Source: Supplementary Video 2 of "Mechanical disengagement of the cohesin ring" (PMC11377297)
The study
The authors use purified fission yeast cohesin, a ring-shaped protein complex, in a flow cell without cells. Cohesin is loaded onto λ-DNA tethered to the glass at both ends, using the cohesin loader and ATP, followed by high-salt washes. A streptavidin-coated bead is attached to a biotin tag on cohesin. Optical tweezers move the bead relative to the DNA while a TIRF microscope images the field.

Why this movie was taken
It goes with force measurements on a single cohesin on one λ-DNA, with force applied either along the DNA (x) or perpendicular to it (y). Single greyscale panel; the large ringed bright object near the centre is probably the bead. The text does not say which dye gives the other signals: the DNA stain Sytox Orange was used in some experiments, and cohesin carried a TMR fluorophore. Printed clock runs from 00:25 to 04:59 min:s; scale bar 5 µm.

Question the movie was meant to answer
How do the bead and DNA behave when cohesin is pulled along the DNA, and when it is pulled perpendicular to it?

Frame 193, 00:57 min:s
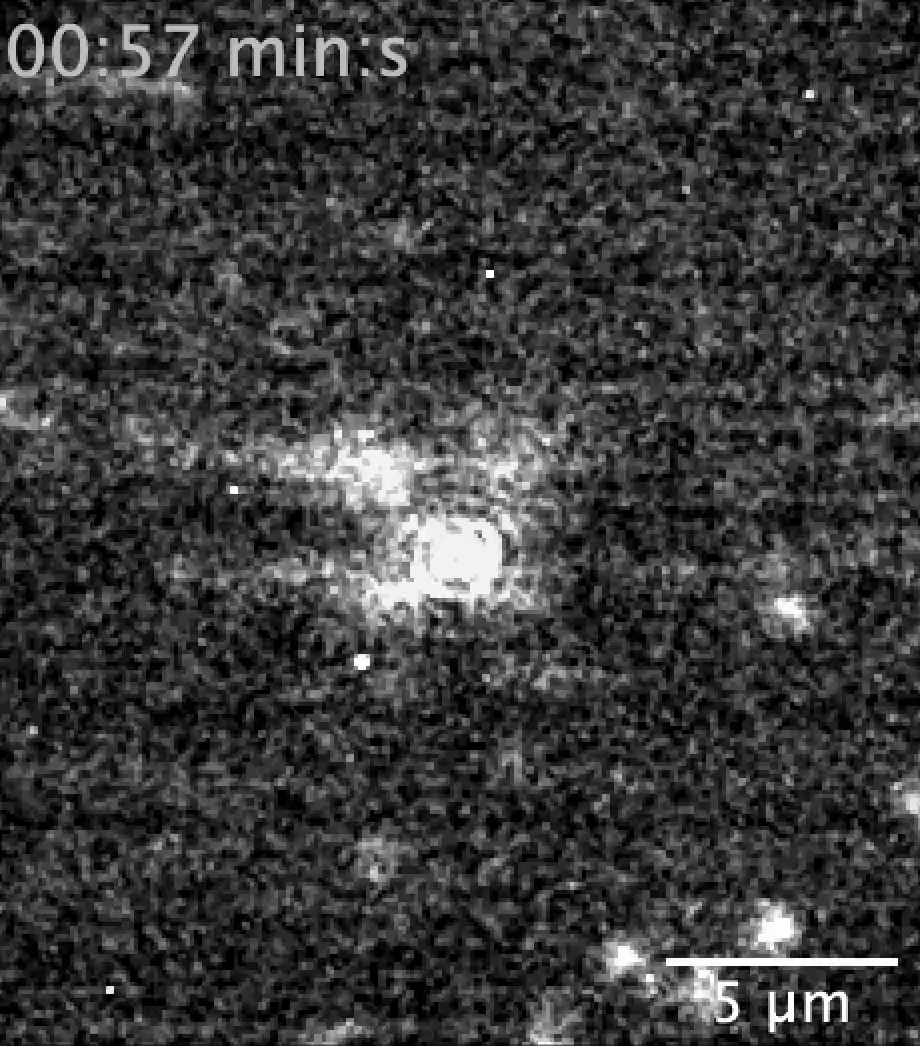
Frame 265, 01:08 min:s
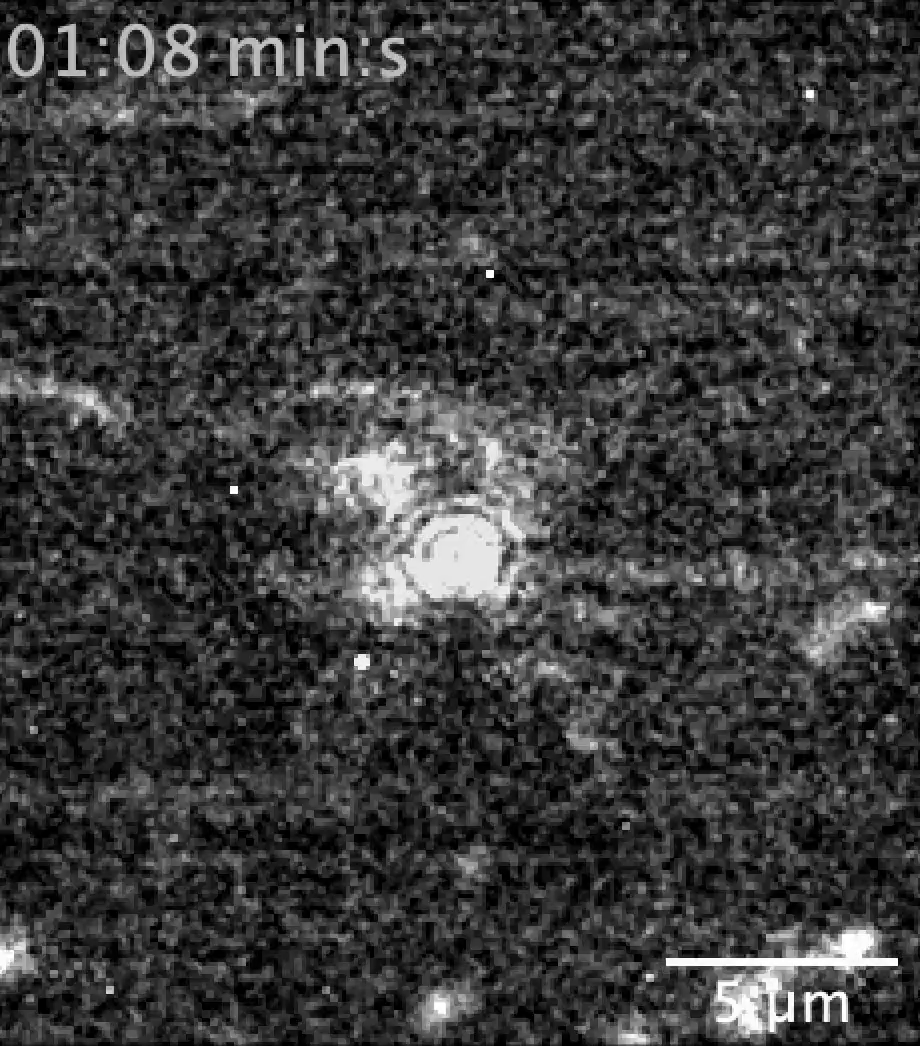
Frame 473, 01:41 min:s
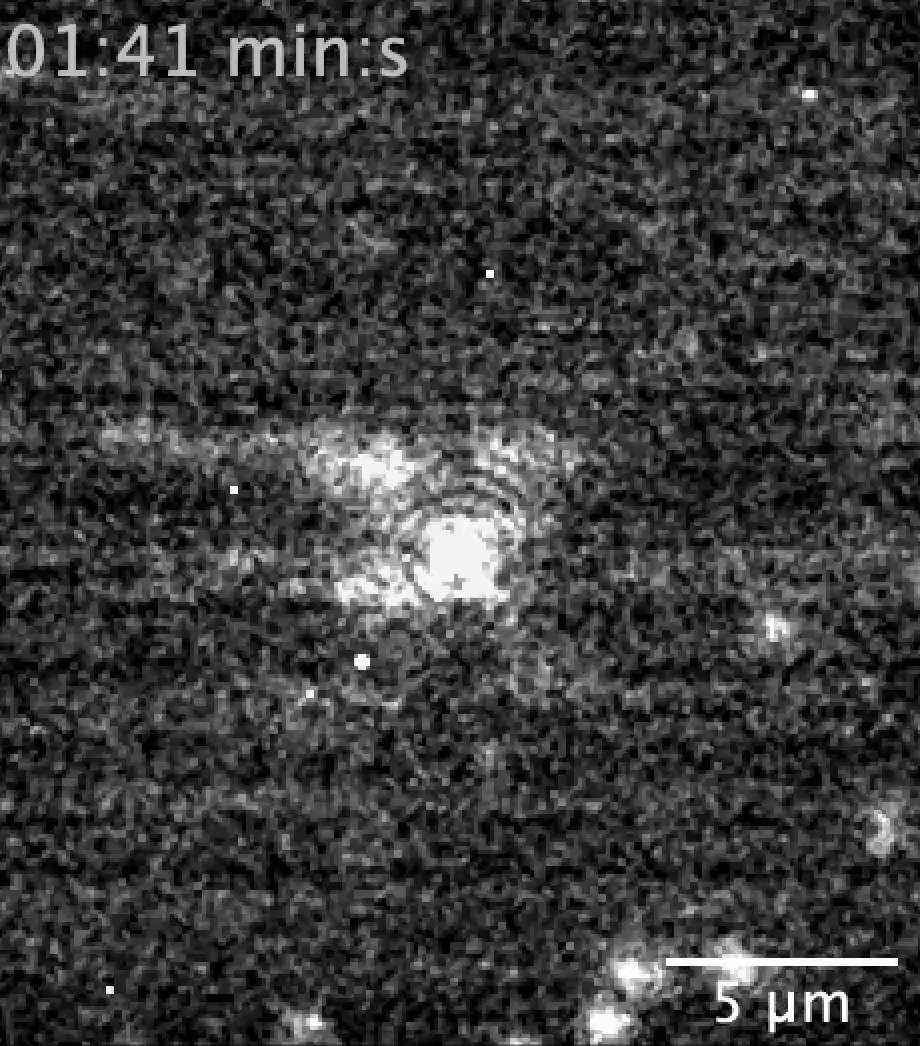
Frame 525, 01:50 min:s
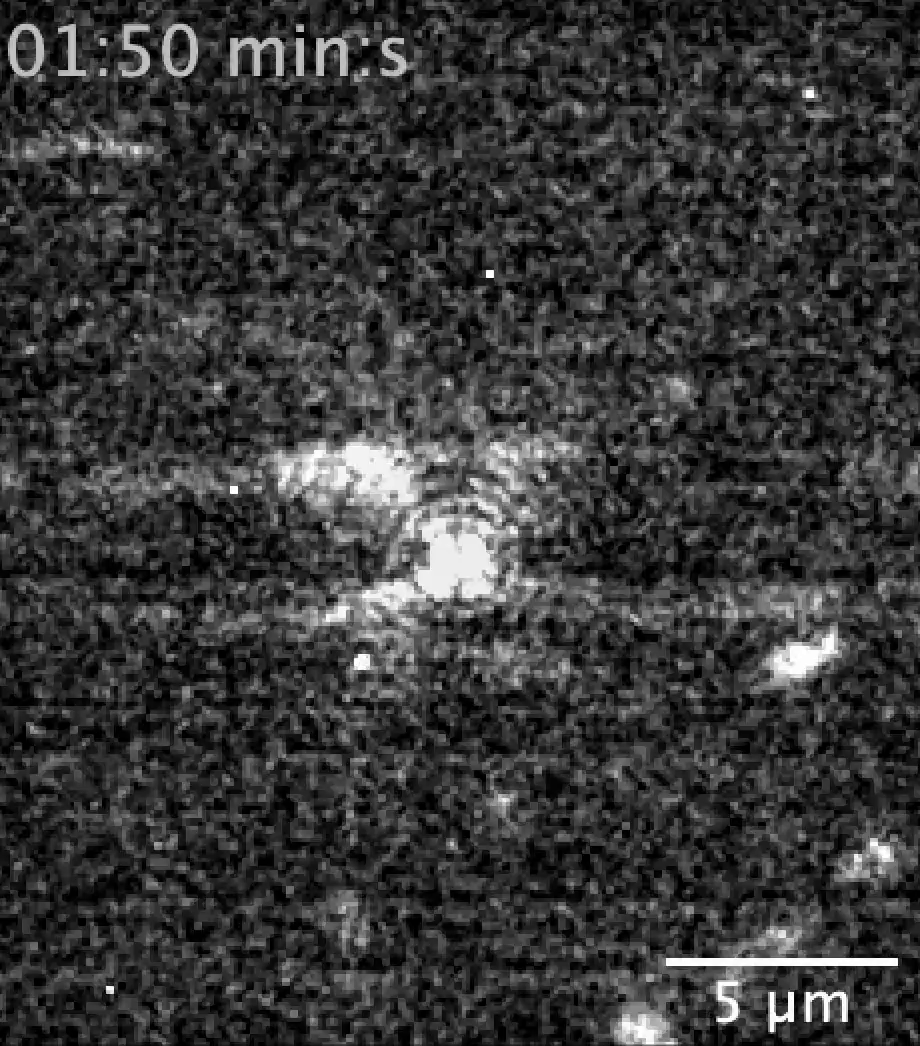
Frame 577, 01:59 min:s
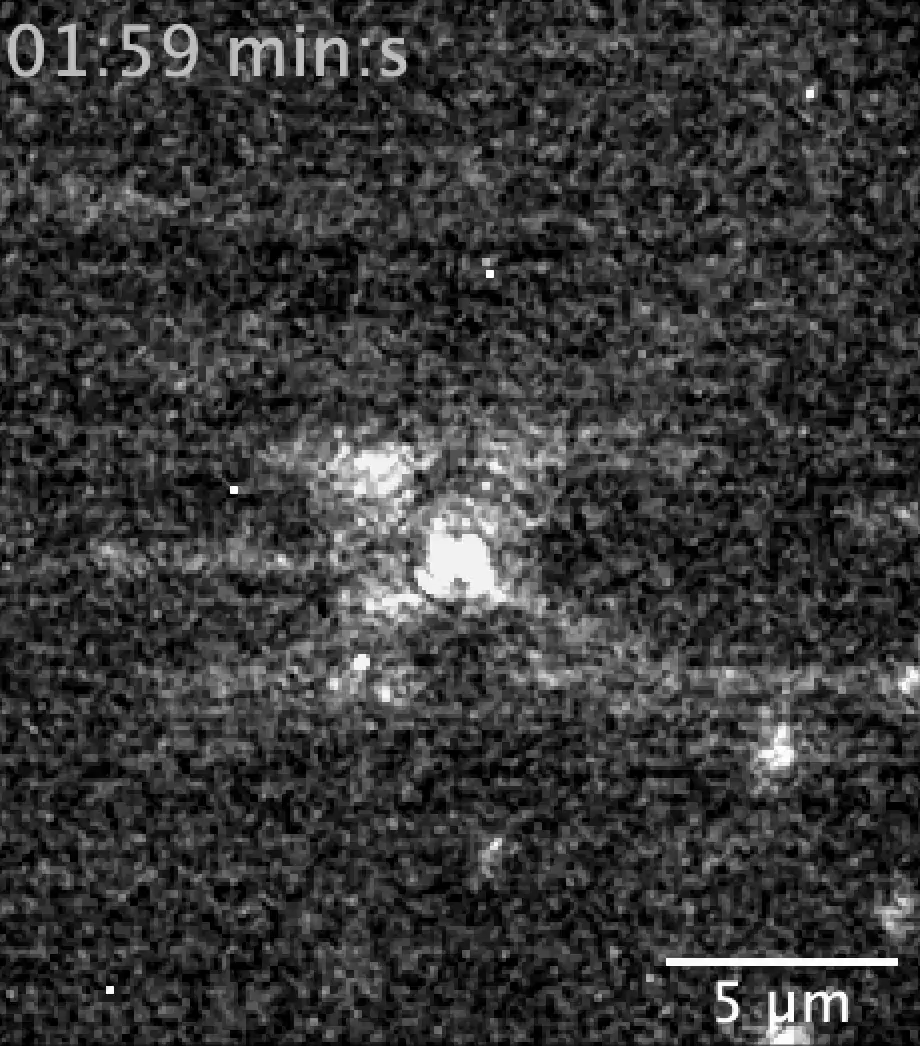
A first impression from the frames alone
The same bead-DNA link slides lengthwise without visible drag but catches the helix sideways. Seen: the surface ran 6.4 µm along the DNA and 3 µm back while the strand beside the bead stayed level and no DNA bunched up. Crosswise movement of the surface then drew the strand into a V with its point at the bead. Lengthwise sliding alone could mean an uncoupled bead, and the V alone could mean a fixed grip; having both on one bead argues against each. Inference: the contact encloses the helix but does not clamp it, as a topological ring would. The images give no force, and the single cohesin itself is not visible.

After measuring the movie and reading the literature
Cohesin bead slides along DNA, catches it sideways
In one recording, a bead attached to a DNA-bound cohesin ring could be moved several micrometres along the DNA without visibly disturbing it but pulled the DNA into a V when moved sideways, which the paper itself reports and plots with forces.

The decisive tests cannot be run here: no movie shows a bead without cohesin, a cleaved ring or a loader-free control, and this is one bead on one DNA. 

The movements are real. Tracking surface landmarks shows the stage moving 6.9 µm along the DNA and 3.5 µm back, then 8.4 µm crosswise, a second lengthwise excursion of 2.3 µm, and finally crosswise the other way. Aligned to the surface, the crosswise hold shows a V pointing at the bead, with feet about 9.2 µm apart. The strand to the bead's right vanishes from its resting place when the V rises, and its end is the V's right foot, so it is the trapped DNA. The strand at far left stays: it is a neighbour, so that half of the 'level strand' evidence does not count. Bunching beside the bead is hidden by glare.

The reader argued that lengthwise freedom plus a sideways V argues against a fixed grip. It does not, because the DNA is slack. With the paper's contour length and elasticity, a grip near mid-molecule would feel about 0.7 pN at either end of the run, below the noise visible in Fig. 2a. I tested how DNA is shared between the arms. A fixed grip predicts a 1.75-fold brightness change in the right arm, sliding none. I measured 1.15 (0.85-1.40), and a simulated grip came back as 1.76. Against this, a narrower segment gave 1.33 (0.98-1.61), the forward and return runs disagree, and an empty control row carried glare that could hide part of a fixed-grip change. The test leans to sliding and does not settle it.

Three of four other movies opened show a sideways V; none contains a lengthwise run. One shows the cohesin spot gone after DNA cleavage. A covalently attached bead also pulls on the DNA, so the V shows coupling, not a ring. Topology rests on the paper's loader and ATP dependence, 25 of 25 cohesins leaving cleaved DNA, and gate crosslinking.

The paper reports this finding in its text and plots it in Fig. 2a: near-free sliding in x, about 30 pN in y, read as topological. Sliding cohesin bridges and free diffusion were known. What remains is the slack-DNA caveat and a 0.74-0.84 mismatch between the movie's scale bar and the figure or the DNA length. The finding is the movie's stated message and scores low.

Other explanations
1) Fixed grip near mid-DNA, with slack DNA (about 18%). For: with the paper's 16.32 µm contour, a worm-like-chain fixed grip at the V-hold partition costs only about 0.7 pN at each end of the run, below the visible noise of Fig. 2a; a covalent biotin bead also pulls on DNA sideways (Ext. Data Fig. 2d); the weak points of the brightness test above. Against: the main brightness ratio; the grip must sit at about 0.45-0.55 of the contour, or force at one run end exceeds 2-3 pN.
2) Non-topological or multi-cohesin sliding contact (about 5%). For: the images show no ring. Against: almost no cohesin survives salt washes without loader and ATP.
3) Uncoupled during the lengthwise run and attached later (under 5%). For: nothing in the lengthwise frames alone excludes it. Against: it needs capture just before the V; beads were bound and excess washed out beforehand.
4) Bead on a different DNA from the visible right strand. Not supported: that strand vanishes when the V rises and ends at the V's right foot.

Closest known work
PMC11377297 (opened): the source; same movie, same observation, same inference, with forces. Nearest other paper, PMC6881171 (opened): cohesin bridges between two DNAs slid when beads were moved in x (3 of 3 experiments) and resist high force; differs by two DNAs in a quadruple trap and no bead on the ring. PMC5167347 (opened): human cohesin diffuses on λ-DNA at 1.72 µm²/s and is released by DNA or TEV cleavage; no pulling. Left as new: no biology; only the caveat that slack DNA weakens the lengthwise half of the test.

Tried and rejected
Radial-symmetry bead tracking was noisy and drifted. The core centroid as a force gauge was rejected because it did not follow the final downward pull (-0.5 px) and stayed at 0.8-1.1 px after the hold. First mosaic failed on canvas size, rerun. Left-arm brightness and strand tilt were dropped because a neighbouring DNA overlaps. Alignment of Fig. 2a forces to the clock was dropped: the time axes do not match and source data were not available.

